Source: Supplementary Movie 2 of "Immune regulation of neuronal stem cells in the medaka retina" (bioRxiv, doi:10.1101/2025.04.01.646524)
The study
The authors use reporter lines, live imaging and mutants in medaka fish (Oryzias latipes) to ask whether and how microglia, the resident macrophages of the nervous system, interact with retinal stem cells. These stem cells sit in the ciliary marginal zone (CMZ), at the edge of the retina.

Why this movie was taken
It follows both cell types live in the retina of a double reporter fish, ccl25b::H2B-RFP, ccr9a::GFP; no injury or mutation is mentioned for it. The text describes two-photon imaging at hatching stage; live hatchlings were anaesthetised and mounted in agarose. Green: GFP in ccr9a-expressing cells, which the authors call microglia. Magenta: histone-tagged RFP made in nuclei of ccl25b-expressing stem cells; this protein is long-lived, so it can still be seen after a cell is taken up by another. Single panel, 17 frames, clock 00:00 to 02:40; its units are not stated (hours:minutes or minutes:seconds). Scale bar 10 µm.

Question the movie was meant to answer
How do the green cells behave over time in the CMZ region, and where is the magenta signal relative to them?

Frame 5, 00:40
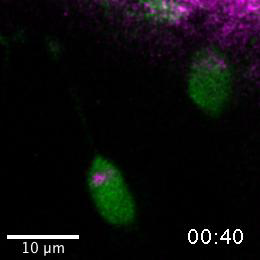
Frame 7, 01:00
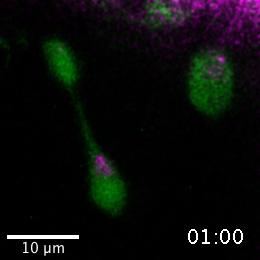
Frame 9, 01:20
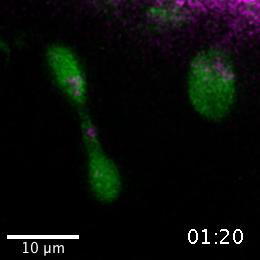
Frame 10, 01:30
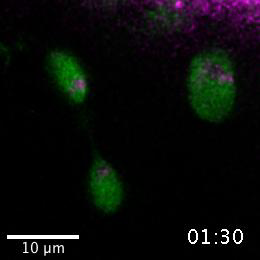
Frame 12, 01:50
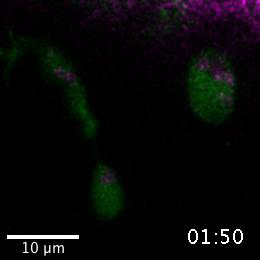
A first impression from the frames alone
RFP cargo seems to cross a narrow neck, split unevenly between two bodies, and partly come back. Seen: the RFP clump moves to the neck (01:00) and stretches lengthwise in it (01:10). At 01:20 it is replaced by a larger clump in the leading swelling and one speck in the neck. By 01:30 the neck speck is gone and RFP again sits at the neck end of the old body. The notes estimate that about four fifths of the RFP is conserved and that the final split is about three to one. Established: microglia can move their soma into a process, divide, or pass material to neighbours through thin bridges. Inference: the order of events fits cargo shared through a continuous cytoplasmic channel in both directions. This could occur within one stretched cell, between daughters, or between two connected cells. The movie was shown for motility and phagosomes, so partitioning of stem-cell-derived cargo would be an additional behaviour.

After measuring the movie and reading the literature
Immune cell shares its swallowed cargo between two bodies
In one event filmed in a living fish retina, a second immune-cell body filled at the end of a thin process, and most of the stem-cell debris held by the first body moved through the neck, ending up shared between the two.

Microglia at the edge of the medaka retina take up stem cells, and their phagosomes keep the red histone tag. Does a red clump really pass through a narrow neck, split, and partly return? This is 1 event in 1 movie, with no z-stack and no nuclear or membrane label; cell number and cytoplasmic continuity cannot be tested.

Seen: for six frames one GFP body holds a red clump and sends a thin process to a distant point. At 01:00 a second body fills there. At 01:10 a GFP plug lies in the neck while the clump becomes two beads behind it. At 01:20 most red is in the new body, one bead is in mid-neck and 8% is left below. At 01:30 the neck is empty and the old body has regained red. The upward move is six times larger than any ordinary frame-to-frame change. The return is only 1.3 times the largest one, although the neck's loss matches the old body's gain at several thresholds. Focus alone does not explain the upward move: the old body loses 93% of its red but 9% of its GFP, and the static cell changes little.

Corrected: the 3:1 split is not the final state. It is 2.6 at 01:30, 2.0 at 01:40 and 1.2-1.7 later.

Inferred: one cell's cytoplasm was redistributed, because the old body roughly halves as the new one fills. The support is moderate. The same volume measure drifts more in the static cell than in the pair, and raw GFP of the pair rises 46% before falling; relative to the static cell it is equal before and after. A second microglia entering the imaged depth stays possible. Stretching and division cannot be told apart. Two-way transport is untested; a neck retracting to both sides would look the same.

The paper prints these same frames in Fig. 2D with arrowheads on both clumps and calls it phagosome transport. Its Fig. 3A shows another two-body GFP shape joined by a thin process, in a mutant still, without comment; so the shape is not unique, but no cargo movement can be read there. The nearest known work is phagosome transport along zebrafish microglial branches; cargo splitting is known in Muller glia, partition in dividing macrophages and exchange between microglia through nanotubes. What is left is one measured case of cargo ending in both of two connected bodies: a modest addition to a printed figure.

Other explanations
1. Two microglia, the upper one entering the imaged depth, with transfer through a bridge (about 20%). For: the upper body appears within one interval where a faint GFP/RFP speck already lay; raw pair GFP rises 46%; published precedent in culture. Against: the lower body halves at the same time; static-normalised GFP is the same at frames 6 and 10 (1.16, 1.14).
2. Focus or depth change only (about 10%). For: slice or projection is not stated; faint lower spots at frame 9. Against: lower RFP falls 93% from frame 8 to 9 while lower GFP falls 9%; static-cell GFP changes 6%, its RFP 22%.
3. Digestion plus new uptake (about 5%). Against: RFP total kept relative to the static cell, no nearby source.
4. Bleaching or focus loss adds to dimming in frames 12-17 but cannot move signal between bodies.

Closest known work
All opened by keyword passages, none read whole.
Nearest: PMC9674339: zebrafish microglia carry phagosomes from branch tips to the soma. Same: phagosome transport along a microglial branch in a live fish. Differs: toward one soma, no sharing between two bodies. 
PMC10820749: in live zebrafish retina Muller glia fragment cargo and share it with neighbours. Differs: Muller glia, between cells; calls microglial phagocytosis more uniform.
PMC2535564: ingested particles partition between daughters of dividing macrophage-like cells. Differs: culture, division confirmed.
PMC8527836: microglia pass alpha-synuclein through nanotubes, mitochondria both ways. Differs: between cells, protein fibrils.
PMC8341987: adult mouse microglia form doublets and split in vivo. Differs: no cargo.
PMC8651297: under 20% of ocular microglial precursors proliferate in zebrafish embryos.
PMC13615679: published source paper.
Left as new: one microglia-like pair, in vivo, whose cargo ends up in both of two bodies, with numbers.

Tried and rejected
Went against the reading: the volume estimate is accurate on a synthetic ellipsoid (169 vs 170 um3) but drifts from 146 to 233 in the static cell, so tight conservation is withdrawn; raw pair GFP rises 46% from frame 6 to 9; pair GFP over static GFP falls from 2.08 to 0.70 across the movie; RFP total falls 44% at frame 12; the split ratio is not 3:1 after frame 11, and late crosstalk (4-11%) weakens late ratios; the return step is only 1.3 times the largest ordinary fluctuation; GFP ratio is too variable to test continuity, and bridge closure is unproved as GFP stays 1-8 grey levels after frame 12.
Rejected: global focus change at frames 8-9, drift, repeated frames. The faint speck at the process tip in frames 1-8 is not the moving clump. Neck widths in a check used a wrong scale and are not used. Movie 3 is a non-test.

